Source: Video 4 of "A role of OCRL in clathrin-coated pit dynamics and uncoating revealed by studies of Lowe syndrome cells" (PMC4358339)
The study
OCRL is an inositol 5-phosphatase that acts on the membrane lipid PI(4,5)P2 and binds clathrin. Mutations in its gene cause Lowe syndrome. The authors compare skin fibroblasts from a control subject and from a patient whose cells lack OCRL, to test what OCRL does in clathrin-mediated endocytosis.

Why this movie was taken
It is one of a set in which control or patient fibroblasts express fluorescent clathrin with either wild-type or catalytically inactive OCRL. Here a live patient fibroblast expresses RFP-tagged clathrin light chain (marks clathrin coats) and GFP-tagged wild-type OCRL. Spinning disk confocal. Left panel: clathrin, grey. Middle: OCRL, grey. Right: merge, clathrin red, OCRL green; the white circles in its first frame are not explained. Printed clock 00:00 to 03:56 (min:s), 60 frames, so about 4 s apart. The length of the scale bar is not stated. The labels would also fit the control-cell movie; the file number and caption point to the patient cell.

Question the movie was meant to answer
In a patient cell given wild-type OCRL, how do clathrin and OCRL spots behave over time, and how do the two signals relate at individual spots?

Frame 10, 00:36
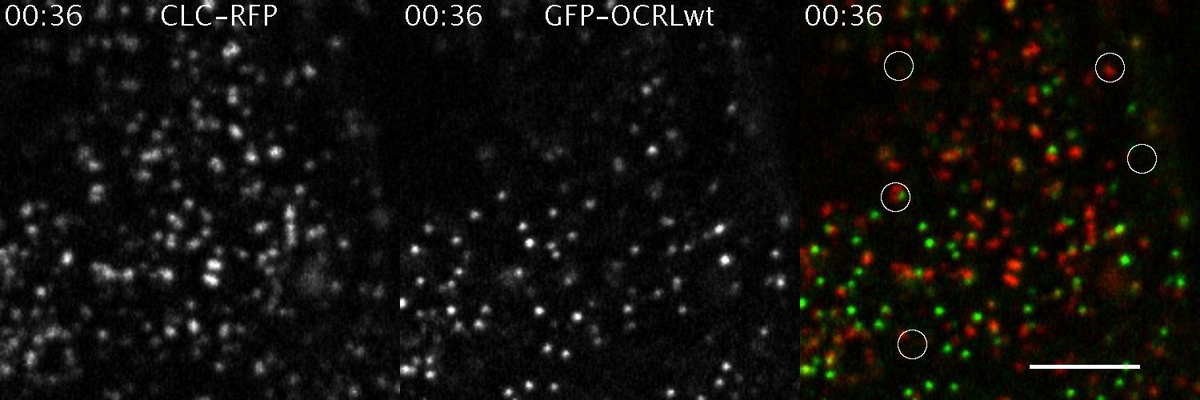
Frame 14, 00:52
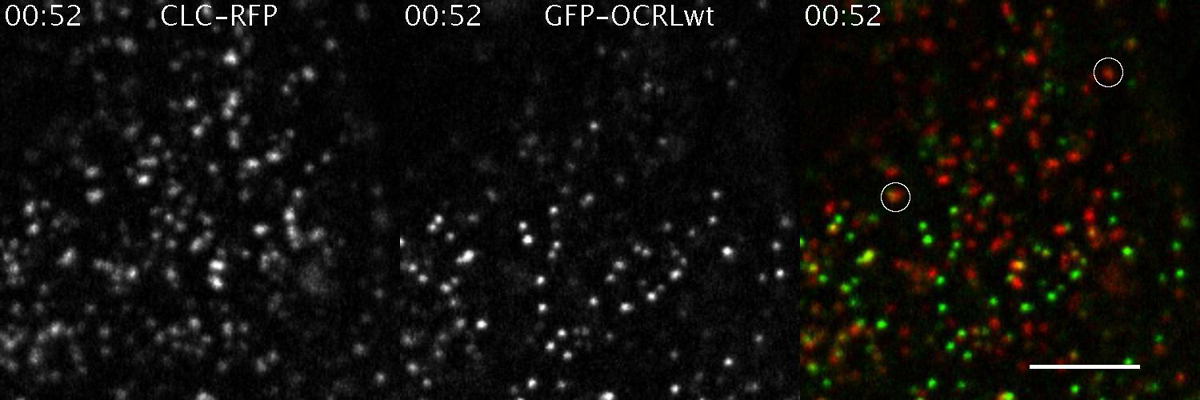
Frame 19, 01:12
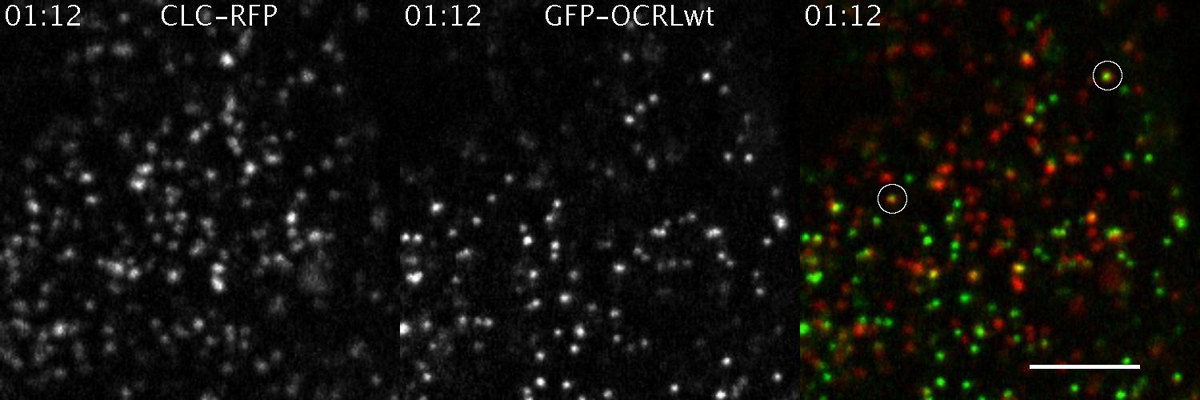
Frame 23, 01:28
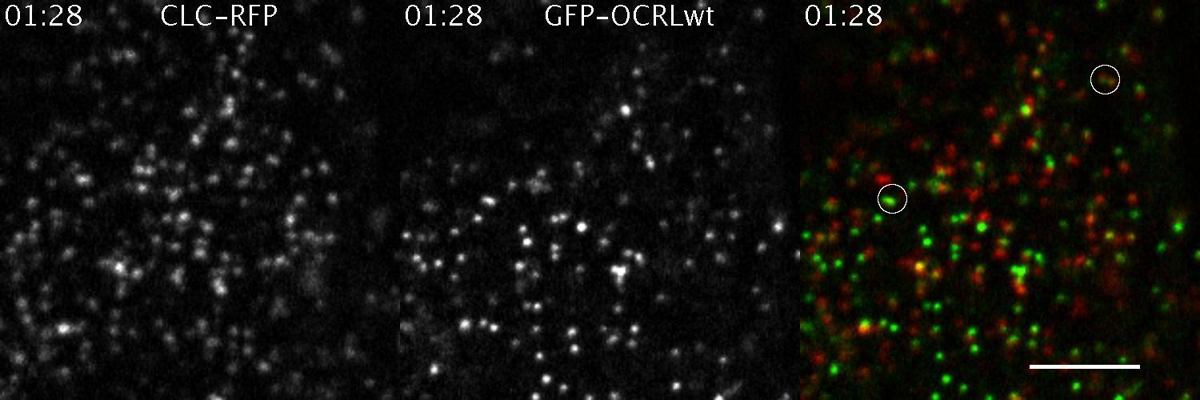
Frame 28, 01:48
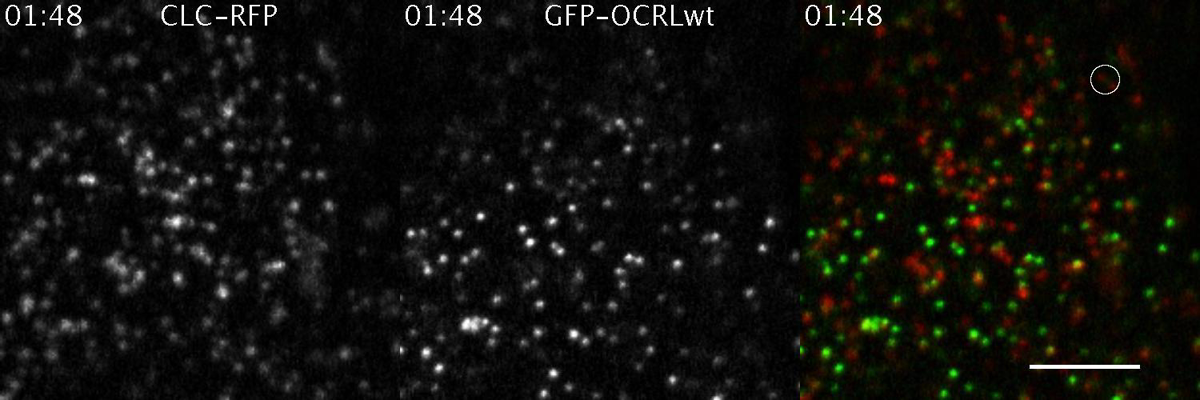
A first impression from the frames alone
OCRL often appears beside a coat before the coat is covered or lost. Seen: at several coats a compact OCRL spot first sits off-centre. At the left-middle coat the side spot fades before OCRL appears over the coat. At the central coat a spot beside the clathrin at 02:28 is followed by strong overlap at 02:36. Simple recruitment from the cytosol would be expected to brighten on the coat itself. Inference: OCRL may arrive on a nearby vesicle or endosome, or mark one pit or a neck at the edge of a larger coat. The notes treated these individually, but the recurrence deserves a test.

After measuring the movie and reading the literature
OCRL spots beside coats match chance crowding
In this one cell a few clathrin coats do have an OCRL spot beside them first, but OCRL starts lay 4-9 pixels from a coat in only 128 events (19%, against 22% expected from crowding), so the striking cases do not form a general pattern; a small excess closer in, at 3-6 pixels, is left unexplained.

OCRL removes a phosphate from PI(4,5)P2 and joins clathrin pits late. The first reader saw OCRL appear beside coats before covering them. Two decisive tests cannot be run here: simultaneous registered imaging, and OCRL mutants that lose clathrin or Rab binding. Mechanism is therefore untested, and each movie is one cell.

The pictures are partly right. At the left-middle coat OCRL sits 6-9 px from the clathrin peak, fades, returns on the other side and then overlaps. The clathrin is two-lobed and the episode ends as two OCRL spots. The coat above looks like a doublet in which OCRL covers one lobe, that lobe dims and the other stays. At the central coat the side spot lies on a dimmer clathrin neighbour, with OCRL already close to the main coat. The fourth example is a dim 3.5 px displacement.

The pattern does not generalise. In the main movie 239 OCRL tracks began within 3 px of a coat, 128 at 4-9 px and 178 beyond 12 px; the 128 are 19.1% of events, with 22.0% expected from shifted copies. Onset density is 16.7 times chance at the centre and 0.86, 0.84 and 0.98 at 6-9 px. One run with 80 fairly bright artificial side-first events at 7 px produced a visible bump; dimmer or closer displacements were not tested. In 122 events followed on one coat, median distance was 1.59 px at onset and 1.65 px at maximum.

Several results go the other way. Onsets are above chance at 3-6 px in both cells expressing wild-type OCRL. In the control-cell movie 164 side onsets are slightly above chance (19.5% vs 16.9%). Side spots reach coats far more often than shifted spots (52 of 128 vs 10%), although equally often in reversed time (93 of 191). Clathrin under side spots rises with OCRL more than at isolated spots. Small offsets persist and follow the clathrin long axis. So some side spots belong to the coat structure; neighbouring pits, channel bleed and a true lateral position cannot be separated. One-sided clathrin loss, expected for one pit of a doublet, was null (n=169 and 187).

The source shows timing, not position (Figure 4). Taylor et al. report OCRL1 after scission, and scission that can spare its host coat, so an OCRL vesicle beside a surviving coat is expected. I judge the frequent side-first pattern unsupported.

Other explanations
1. OCRL arrives on a vesicle or endosome that moves to the coat, as a common route (about 5%). For: 52 of 128 side onsets later come within 2.5 px of a coat vs 10% of 1178 shifted cases; Video 2, 73 of 164 vs 10%. Against: time-reversed, 93 of 191 (49%) in the main movie, 67 of 170 (39%) in Video 2, so no consistent inward direction. Single events are not excluded; no endosome marker.
2. Lateral or neck position on one coat, offset under about 5 px (about 15%). For: offsets persist between frames (r about 0.6 main, 0.47 Video 2) and tend to follow the clathrin long axis (mean |cos| 0.78 vs 0.63 at 3.5-5 px); the 3-6 px excess. Against: neighbouring pits and OCRL-correlated signal in the clathrin channel (slope 0.047 and 0.083) could give the same; no clear onset-to-peak change. Not resolved here.
3. Sequential-channel motion. Methods state sequential acquisition. Against: offset does not follow coat velocity in the main movie (r 0.00, 0.04, n=1990); weak in Video 2 (r 0.09, 0.08).
4. Static misregistration: real, 1.2-1.4 px, corrected; regional residuals mostly <=0.3 px. Too small for 6-9 px.
5. Detector limits: peaks closer than about 4 px merge, so double coats read as one and nearby coats are under-counted; this affects distances at two-lobed sites.

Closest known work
Nearest opened: PMC3062526 (Taylor 2011, passages): OCRL1 is recruited after scission with the GAK module, and scission can be non-terminal, leaving the host coat. Same: late OCRL, and an OCRL vesicle near a surviving coat would fit. Differs: other cells, TIRF; no OCRL offset in passages read.
PMC4358339 (source, opened): same movies, timing only.
PMC2731173 (pits and plaques, one passage): position of epsin relative to clathrin, not OCRL.
PMC4278560 (OCRL review, passages): OCRL at late pits, vesicles and endosomes.
PMC9217951 (asymmetric actin at endocytic sites): search abstract only.
Left as new: nothing established; only a small unexplained 3-6 px excess and a few doublet examples.

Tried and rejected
Video 3's sharp zero peak as a precision standard: contaminated by shared texture. Video 1: not usable. Velocity-linked offset: absent in main, weak in Video 2. Regional registration: small. Prior clathrin beneath side OCRL: 35% vs 37% main, 29% vs 24% Video 2. One-sided clathrin loss: null in both. Inward approach: positive against shifted spots in both, not directional on time reversal. Not run: simultaneous two-camera imaging, binding mutants, injection of dim or 3-5 px events, repeat injections.

